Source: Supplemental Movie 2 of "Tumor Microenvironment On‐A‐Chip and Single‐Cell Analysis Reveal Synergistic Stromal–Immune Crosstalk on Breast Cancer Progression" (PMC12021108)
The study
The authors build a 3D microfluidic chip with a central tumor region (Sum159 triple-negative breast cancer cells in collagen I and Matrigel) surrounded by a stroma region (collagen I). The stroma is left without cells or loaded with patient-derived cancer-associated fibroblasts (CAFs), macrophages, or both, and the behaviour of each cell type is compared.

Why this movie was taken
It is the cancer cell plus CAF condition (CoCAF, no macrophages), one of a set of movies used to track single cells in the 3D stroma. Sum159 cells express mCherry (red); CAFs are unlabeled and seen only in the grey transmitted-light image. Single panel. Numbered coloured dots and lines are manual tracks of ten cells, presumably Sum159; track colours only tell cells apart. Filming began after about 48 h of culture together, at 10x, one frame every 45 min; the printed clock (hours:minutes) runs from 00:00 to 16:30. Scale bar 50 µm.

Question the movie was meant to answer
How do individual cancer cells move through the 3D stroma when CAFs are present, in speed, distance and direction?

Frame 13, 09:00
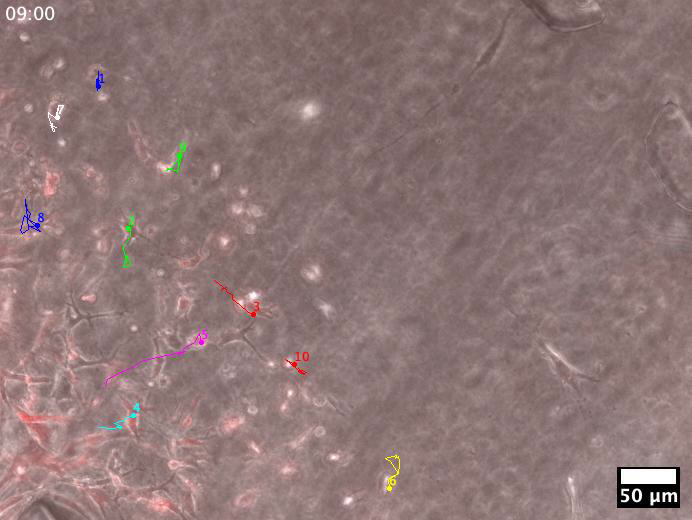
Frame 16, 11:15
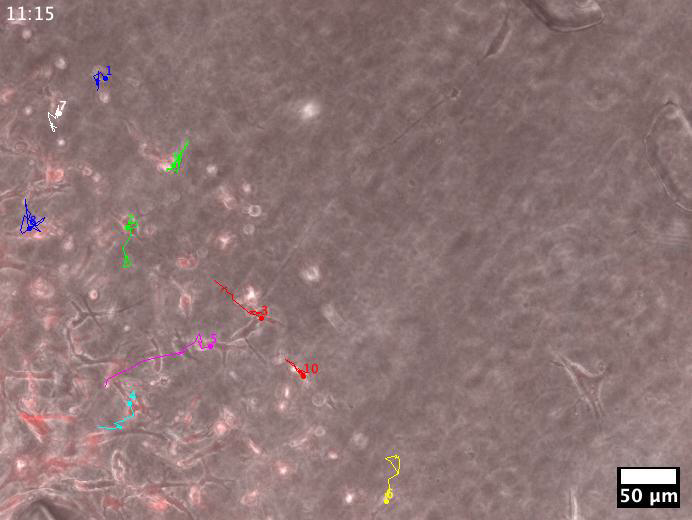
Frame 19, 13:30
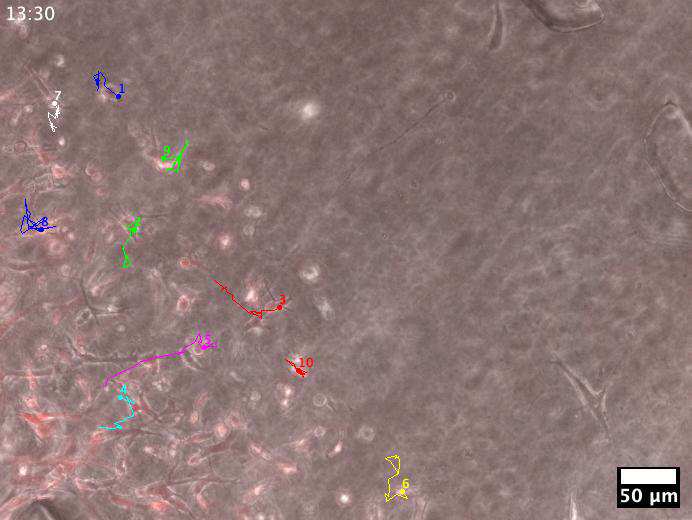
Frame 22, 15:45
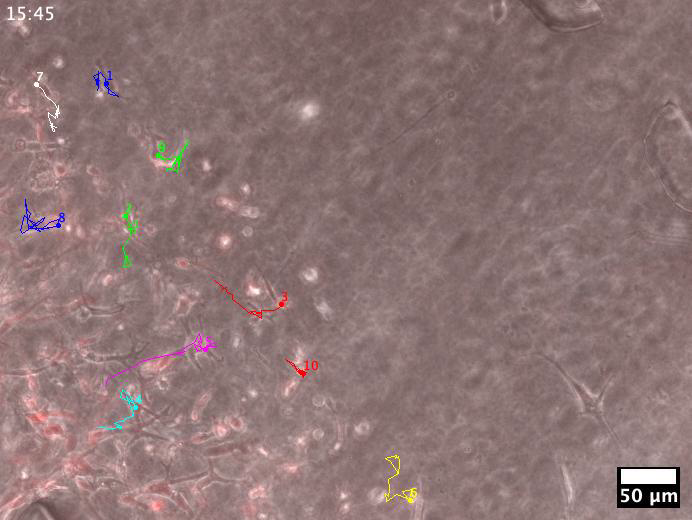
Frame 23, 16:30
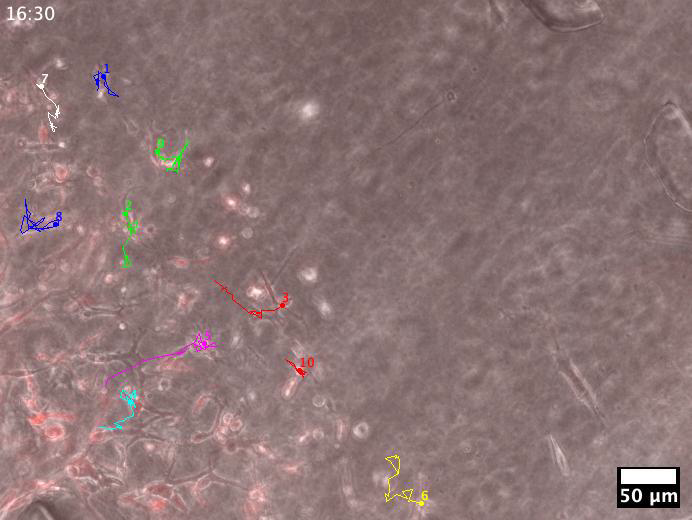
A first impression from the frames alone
A migrating CAF leaves a knobbed thread that persists for hours after the cell has gone. A swelling appears on the thin tail by about 09:00. The cell's rear is free by about 11:15, and the thread and knob stay in the gel to 16:30 without a cell body. Established: fibroblasts can leave retraction fibres and membranous tracks, and can align collagen. Inference: the knob favours cell residue over bare collagen. Such a trail could be a lasting cue for cancer cells, but no tracked Sum159 cell meets it here.

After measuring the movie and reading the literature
Moving fibroblast leaves a knobbed thread behind
One fibroblast crawling through collagen gel left the far part of its tail behind as a thin thread ending in a round knob about 5 micrometres wide, and both were still there when the movie ended about four hours after the cell pulled free.

The main claim rests on one event: 1 of the 3 CAFs that the authors track in this field, with no clear repeat in the one other CAF field. The tests that would name the thread's material (membrane label, collagen imaging, z-stack, earlier filming) cannot be run here.

What is seen is clear enough. An unlabelled spindle-shaped CAF in sparse gel travels up and out of view. At first its rear is a thick dark process. As the body advances, this thins to a line of about 72 µm that stays in place to the end. A path drawn only on frames 4-10 finds the same line in frames 17-23, darker than all but 0.6% of 469 shifted copies, and its contrast does not fade. It is faint, and does not beat the strictest null, where each copy picks its own darkest path.

The knob starts earlier than the first reader wrote. A small swelling sits on the tail by about 04:30-06:00, while the tail still joins it to the cell, and becomes a ringed sphere of about 5-6 µm by about 09:45-11:15. The stretch between knob and cell falls almost to background by 12:00, while the far stretch stays. The knob shifts about 9 µm; two measures agree on size but not on how far it points along the thread.

The best reading is a tail that broke or let go at its swelling, leaving its anchored outer part as cell residue (about 65%). That it was first the cell's own process, and ends at the knob, weighs against a simple collagen fibre. But the cell was already in place in the first frame, and a remnant lying on aligned collagen, or a faint link to a cell out of focus, stays possible. The knob looks larger than the 0.5-3 µm given for migrasomes, though optics may exaggerate it.

Movie 1, without CAFs, shows no such thread in the frames viewed. No tracked cancer cell was seen to reach the thread, so guidance is untested.

The source paper reports tracks and speeds, and Figures 1-3 do not point to it. Fibres and swellings behind migrating fibroblasts are well known, CAFs are reported to shed migrasomes, and cancer cells crawl on living fibroblast protrusions. What is left as new is one live example, in a 3D gel, of a long CAF tail that stays. Membrane label with collagen reflection, over many CAFs, would show how common it is.

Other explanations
1. Collagen strand or tunnel aligned by the tail, with a blob of residue at its end: about 20%. For: stable, unfaded, gel-fixed line; the cell was already in place at frame 1. Against: no line remains between knob and departed cell. A membrane remnant lying on aligned collagen is also possible.
2. Thread still joined to another, out-of-focus cell: about 10%. For: faint streaks farther toward the tumor, and the line continues weakly one step beyond (dip 7.0 against null median 2.4, 95th percentile 9.1). Against: next step is at null level (2.0 against 2.2). Needs z.
3. Knob is a true migrasome (a subtype of the best explanation): about 10%. For: swelling on a trailing fibre. Against: about 5-6 µm, above the stated 0.5-3 µm, though the halo may inflate it.
4. Debris stuck to a line: about 3%. Knob grows in place on the tail.
5. Drift, compression or overlay artefact: under 2%.

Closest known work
Nearest opened: PMC11473597, a review: migrating fibroblasts leave retraction fibres with vesicles, straight persistent movement gives more, and detached bodies may stay on the matrix. Same: fibre plus swelling behind a fibroblast. Differs: labelled small bodies.
PMC9950420 (opened): swellings form on retraction fibres, driven by membrane tension. Differs: labelled cells and model tubes.
PMC12541147 (opened): CAFs shed migrasomes in liver cancer, seen by SEM and confocal on dishes. Differs: no live 3D gel in the passages read.
PMC11103717 (opened): size 0.5-3 µm.
PMC6342997 (opened): cancer cells migrate on protrusions of living fibroblasts in collagen. Differs: protrusions still on cells.
Abstracts only: PMC6863396 (rear retraction in 3D matrix), PMC9091308 (vesicle-rich trails of breast cancer cells).
Left as new: one live example in a 3D gel of a CAF tail staying behind, long and with a large knob.

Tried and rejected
Knob onset at 09:00: rejected, it is visible from about 04:30-06:00. A general habit of CAFs: rejected as unsupported (1 of 3). The lower CAF's former left-tail line still scored mean 7.0 after it left, below the null 95th percentile of 8.4, so it is not decisive. The Tri thread as a repeat: not counted. Template knob positions in frames 6-8: not used, the match jumped to the cell. Recoil straight along the thread: downgraded, two measures disagree on direction. Red signal at the knob: 21.5 against background 21.2, no detectable mCherry.

